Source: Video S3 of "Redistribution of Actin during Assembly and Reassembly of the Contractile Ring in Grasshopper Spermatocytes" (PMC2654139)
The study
The authors film primary cultures of flattened spermatocytes from the grasshopper Melanopus femurrubrum. They ask where the actin of the contractile ring, the structure that cleaves the cell, comes from and how it gets there. They use microneedle manipulation of the spindle, fixed-cell staining and live actin labels.

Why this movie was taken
It is part of the live tracking of actin filaments around the time of furrow induction; no spindle manipulation is described for this cell. Actin filaments were labelled by microinjecting Alexa 488-phalloidin, shown here in greyscale (bright = labelled actin). The spindle is not labelled; mitochondria associated with its microtubules autofluoresce and can also appear bright. Single panel, fluorescence time-lapse focused on the cell surface (cortex). The white arrow was added by the authors to mark one actin filament or cable they followed. One image every 10 s, 52 frames, so about 8.5 min if every image is shown. No clock or scale bar is visible in the first and last frames.

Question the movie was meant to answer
How do labelled actin filaments at the cell surface behave, individually and overall, around the time of furrow induction?

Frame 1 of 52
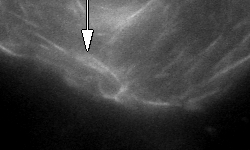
A dividing spermatocyte is showing the stretch of cortex that may soon have to build a cleavage furrow. Beneath its membrane lies a thin layer of actin filaments, crosslinked and pulled on by myosin II. In animal cells generally, spindle microtubules signal to the equatorial cortex after anaphase onset, activating RhoA, which promotes both new filament assembly and myosin contraction. Ring actin could therefore be polymerised in place, or existing filaments could be carried in from elsewhere. Following single labelled cables tests the second route. Phalloidin binds only filamentous actin and stabilises it, so it suits tracking pre-existing filaments but could under-report fresh assembly and slow turnover.

At this moment the cortex holds actin but no evident contractile ring. The cell margin still bows outward without a clear indentation, and cables are scattered along it, running obliquely on both flanks rather than gathered into one band. The cable the authors marked slants toward the margin and ends beside a small loop of actin, perhaps filaments wrapped around a vesicle or a membrane fold. Longer streaks deeper in the cell may be cortical cables too, or autofluorescent mitochondria lined up along spindle microtubules; one frame cannot separate these, nor show where the equator lies.

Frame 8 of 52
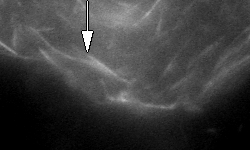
The cortex is remodelling its existing actin before any visible ingression. The marked cable starts as a broad, diffuse band, resolves into two nearly parallel strands by about 20 s, and these draw together into one tighter bundle by 70 s. Crosslinkers or myosin II could be zipping the strands together, though a slight focus change could add to the sharpening. Brightening here need not mean new polymer, since packing the same filaments closer would also do it.

The loop breaks open rather than tightening. Its flank-side arm fades by about 20 s, and its other arm then parts from the cable and shortens onto the margin by about 40-50 s, leaving a compact actin spot there. A faint flank-side arm shows again by 60-70 s, so that arm may have left and re-entered focus rather than disassembled. The cable loses its obvious link to the spot, and its inner end extends farther along the cortex, consistent with sliding or a released tether. Its trailing part bends, so the filaments are probably under uneven forces.

Cables elsewhere also shift and change angle, but they remain scattered on both flanks. The margin still bulges outward, so this local bundling has not yet become a ring.

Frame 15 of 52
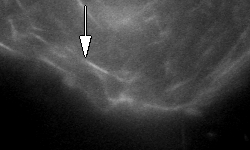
The cortical network is now sorting the marked cable's filaments rather than simply compacting them. Over the first 20–30 s the bundle loosens into a sharp strand and a fainter, broader one nearer the margin, so the tightening I described earlier was not a lasting zipping event. By 50–70 s the sharp strand is a short, straight, bright segment, while its trailing link to actin farther along the flank has faded. Straightness suggests tension, probably from myosin II, with filaments peeling off, being severed or tilting out of focus. The segment shifts only slightly toward the margin, so there is no convincing long-range transport yet.

A faint strand again joins the cable to the margin's actin focus, which has flattened and dimmed, so the earlier separation was not permanent. Cables on the opposite flank also fade, though bleaching or focus could contribute. The margin still bulges outward, and no equatorial band is evident.

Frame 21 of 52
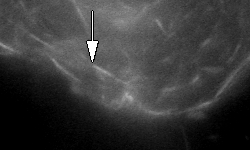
The near-flank cortex is shifting toward the actin focus while the marked cable stays almost still. A neighbouring cable near the margin sharpens and slides mostly along its own axis, together with the small surface bump beside it, several times farther than the marked cable moves. Myosin II contraction at the focus, or local cortical flow, could be carrying this patch of cortex. The focus and the opposite-flank margin shift the same way by a smaller amount, so part of this is movement of the whole cell region. The marked cable keeps its straightness and nearly the same slant and gains no clear ground on the focus, as if still held under tension rather than travelling.

The faint strand linking the cable to the focus fades within about 30 s, while the focus narrows into a compact peak. Myosin-driven contraction could gather that actin, with the strand released or drawn in.

On the opposite flank, actin along the margin resolves into a thinner, sharper cable, and short rods appear farther in. These could be actin bundles, autofluorescent mitochondria, or structures entering focus. No equatorial band or clear ingression is visible yet.

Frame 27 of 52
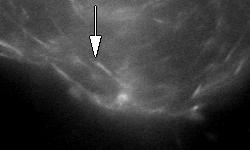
The cortex is linking its actin into longer runs along the margin near the actin focus, while the marked cable pivots. For about 30 s that cable forms a nearly continuous strand to the junction above the focus. It then shortens to a bright segment and tilts more steeply, pointing more nearly at the focus. Its outer end moves little, so this looks more like reorientation than travel; a pull from the focus, probably by myosin II, could do it, with the link slackening, breaking or leaving focus.

The focus becomes rounder and brighter, and actin fills in between it and the near-flank cable, forming one arc. Existing filaments could be merging there, though new assembly is possible.

On the opposite flank, the long margin cable broadens and gives way to separate short cables, with a bright spot where the margin now bends sharply. The margin between focus and spot looks flatter, possibly from local tension, but no furrow is evident.

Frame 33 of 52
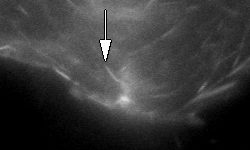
The marked cable is now being drawn into the actin junction above the margin's focus. It rejoins that junction within about 10-20 s, so the gap I noted last time was not a lasting break. The focus itself moves much less than the cable, so part of this displacement is real travel rather than cell drift. In the last 10 s the cable steepens and bows, which suggests its inner end is held while its outer part swings. Myosin II pulling on an anchored bundle could do this, as could flow of the surrounding cortex.

A thicker actin stalk connects junction to focus, and a short strand appears on the junction's other side. Filaments are therefore probably converging from several directions, although local assembly could thicken the stalk too.

The near-flank arc has broken into separate pieces. On the opposite flank, the bright spot fades while long cables sharpen and converge toward the margin, perhaps partly through focus. The cortex is gathering locally, still without a clear furrow.

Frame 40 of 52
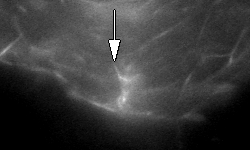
Cortical actin is now gathering toward one line from both sides. The marked cable's inner end stays held at the junction while its outer end swings steadily toward the stalk, steepening over the whole 70 s and appearing shorter. This supports the anchored-pivot reading. On the opposite flank, a short rod separates from the margin cables and shifts progressively toward the stalk, while the actin focus hardly moves. Whole-cell drift cannot explain opposing movements, so cortical flow or myosin II pulling existing filaments inward is probable. If the rod is a mitochondrion, though, it would say less about actin.

The strand across the junction persists, giving a Y whose stem runs to the focus. That stem brightens as the focus elongates into a small loop. Running inward from the margin, it could be early equatorial actin, with assembly also contributing.

Near-flank margin actin becomes a thin continuous cable, while opposite-flank margin cables blur. No clear ingression is visible.

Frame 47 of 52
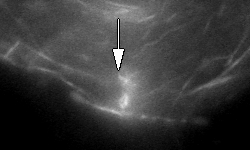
The marked cable is being absorbed into the actin junction. Its outer end swings upright for about 20 s, then draws in and tilts back, leaving only a short stub by 70 s, while junction and focus stay nearly in place. Myosin II reeling an anchored bundle inward would fit, but severing, unbundling or tilting out of focus could also shorten it, and phalloidin's stabilising effect makes simple depolymerisation less likely.

The other arm of the Y dissolves into diffuse haze around the junction. The focus first blurs, then re-forms as a bright, compact loop with a dimmer gap above it, so the stem is not yet a stable furrow band.

The opposite-flank rod barely advances and merges visually with a longer thin strand, so the inward movement I described there has not continued. Long cables sharpen on both flanks. On the near flank one follows the margin to the base of the focus, while another, farther from the margin, points at the junction above it. They could be the next filaments recruited, though focus may help reveal them. The margin still shows no ingression at the focus.

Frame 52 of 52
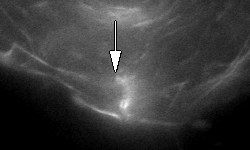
The marked cable has largely merged into a cluster of actin near the margin, where its filaments now seem part of a wider stalk. Its stub stays at the junction without drawing in further, so the rapid shortening has stalled. The junction and focus read as the two ends of one curved column, although actin between them hardly gains on the ends, and the column's brightness relative to the neighbouring cortex has stopped rising. Gathering therefore seems to have paused, while the loop at the column's base becomes more compact, perhaps because myosin II packs its filaments together. The focus shifts slightly toward the margin, but so does the margin, so that is probably drift.

The near-flank margin cable stays taut and bright, ending at the column's base, whereas the opposite-flank cables spread and dim. A diffuse bright patch deeper in the cell lies in line with the column. If it is mitochondria beside the spindle, as the patches underlying furrows in other cells of this study appear to be, the column probably sits near the equator.

Overall, this cell supports movement and local gathering of existing filaments. Pivoting to lie along the column does not argue against cortical flow: in C. elegans embryos, flow converging on the equator compresses the network and aligns its filaments [PMC5117871]. No ingression appears, so whether this column becomes contractile ring remains unshown, and stabilising phalloidin cannot exclude new assembly.

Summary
The spermatocyte's cortex is a network of actin filaments, probably crosslinked and tensioned by myosin II. In other animal cells, spindle signals through RhoA focus contraction at the equator. Here, the cortex begins with scattered oblique cables and an actin loop at the margin, which breaks open within about 20-50 s and leaves a compact spot. The marked cable bundles, loosens and straightens by about 140 s, then keeps nearly the same slant and place until about 240 s. From about 260 to 410 s it rejoins an actin junction above the margin's focus and pivots there, from about 30 degrees to nearly upright, its outer end closing on the column while the focus moves little. By 460 s it is a short stub, and by 510 s it has largely merged into a bright column running inward from the margin. Pulling by myosin II or local cortical flow probably drives this, but neither is shown. The column could be early equatorial actin; no ingression is visible, so its fate remains unknown.

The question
Partly answered. Individually, the marked cable changes its bundling, stays almost in place for about 4 min, then pivots, shortens and is incorporated into a local actin cluster (frames 15, 27, 40 and 52). Its displacement relative to the nearly stationary focus supports real movement of existing filaments. Overall, actin becomes concentrated in one column: its brightness relative to the cortex beside it rises from about 1.2 to 1.8 times by 460 s, then levels off. Other cables move less consistently: a near-flank cable shifts along the margin toward the focus (frames 15-21), and an opposite-flank rod approaches (frames 33-40), then barely advances. This fits transport contributing to furrow actin, but does not establish uniform flow toward the equator. The equator is unmarked, although a deep bright patch, possibly mitochondria beside the spindle, lies in line with the column; no furrow appears. Phalloidin may under-report new filaments, and the neighbouring cortex does not dim as the column brightens, so local assembly remains possible.

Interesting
1. The actin focus persists near one site while cables rearrange around it. It also comes to sit slightly farther in from the margin between about 70 and 270 s. It could be an anchor or contractile node, or actin around a membrane fold or vesicle. Its persistence is fairly clear; its role is a guess. Co-imaging myosin II, anillin and membrane, then laser-ablating the focus, would test it.

2. The cable turns about its inner end before shortening, suggesting that filaments are reoriented as well as transported. In human cells, furrowing begins with contraction of a randomly oriented network whose filaments align along the equator later, in a myosin II-dependent way [PMC5673306]. I am moderately confident of the turn, but tilt out of focus could mimic the shortening. Z-stacks and polarised fluorescence would separate these, and acute myosin inhibition would test the motor.

3. Some cables meet at sharp corners, on the opposite flank in frame 40 and the near flank in frame 52, which suggests crosslinked vertices carrying tension. Confidence is low, because overlap or mitochondria could look similar. A mitochondrial dye would exclude the latter, and recoil after cutting one cable would reveal tension.

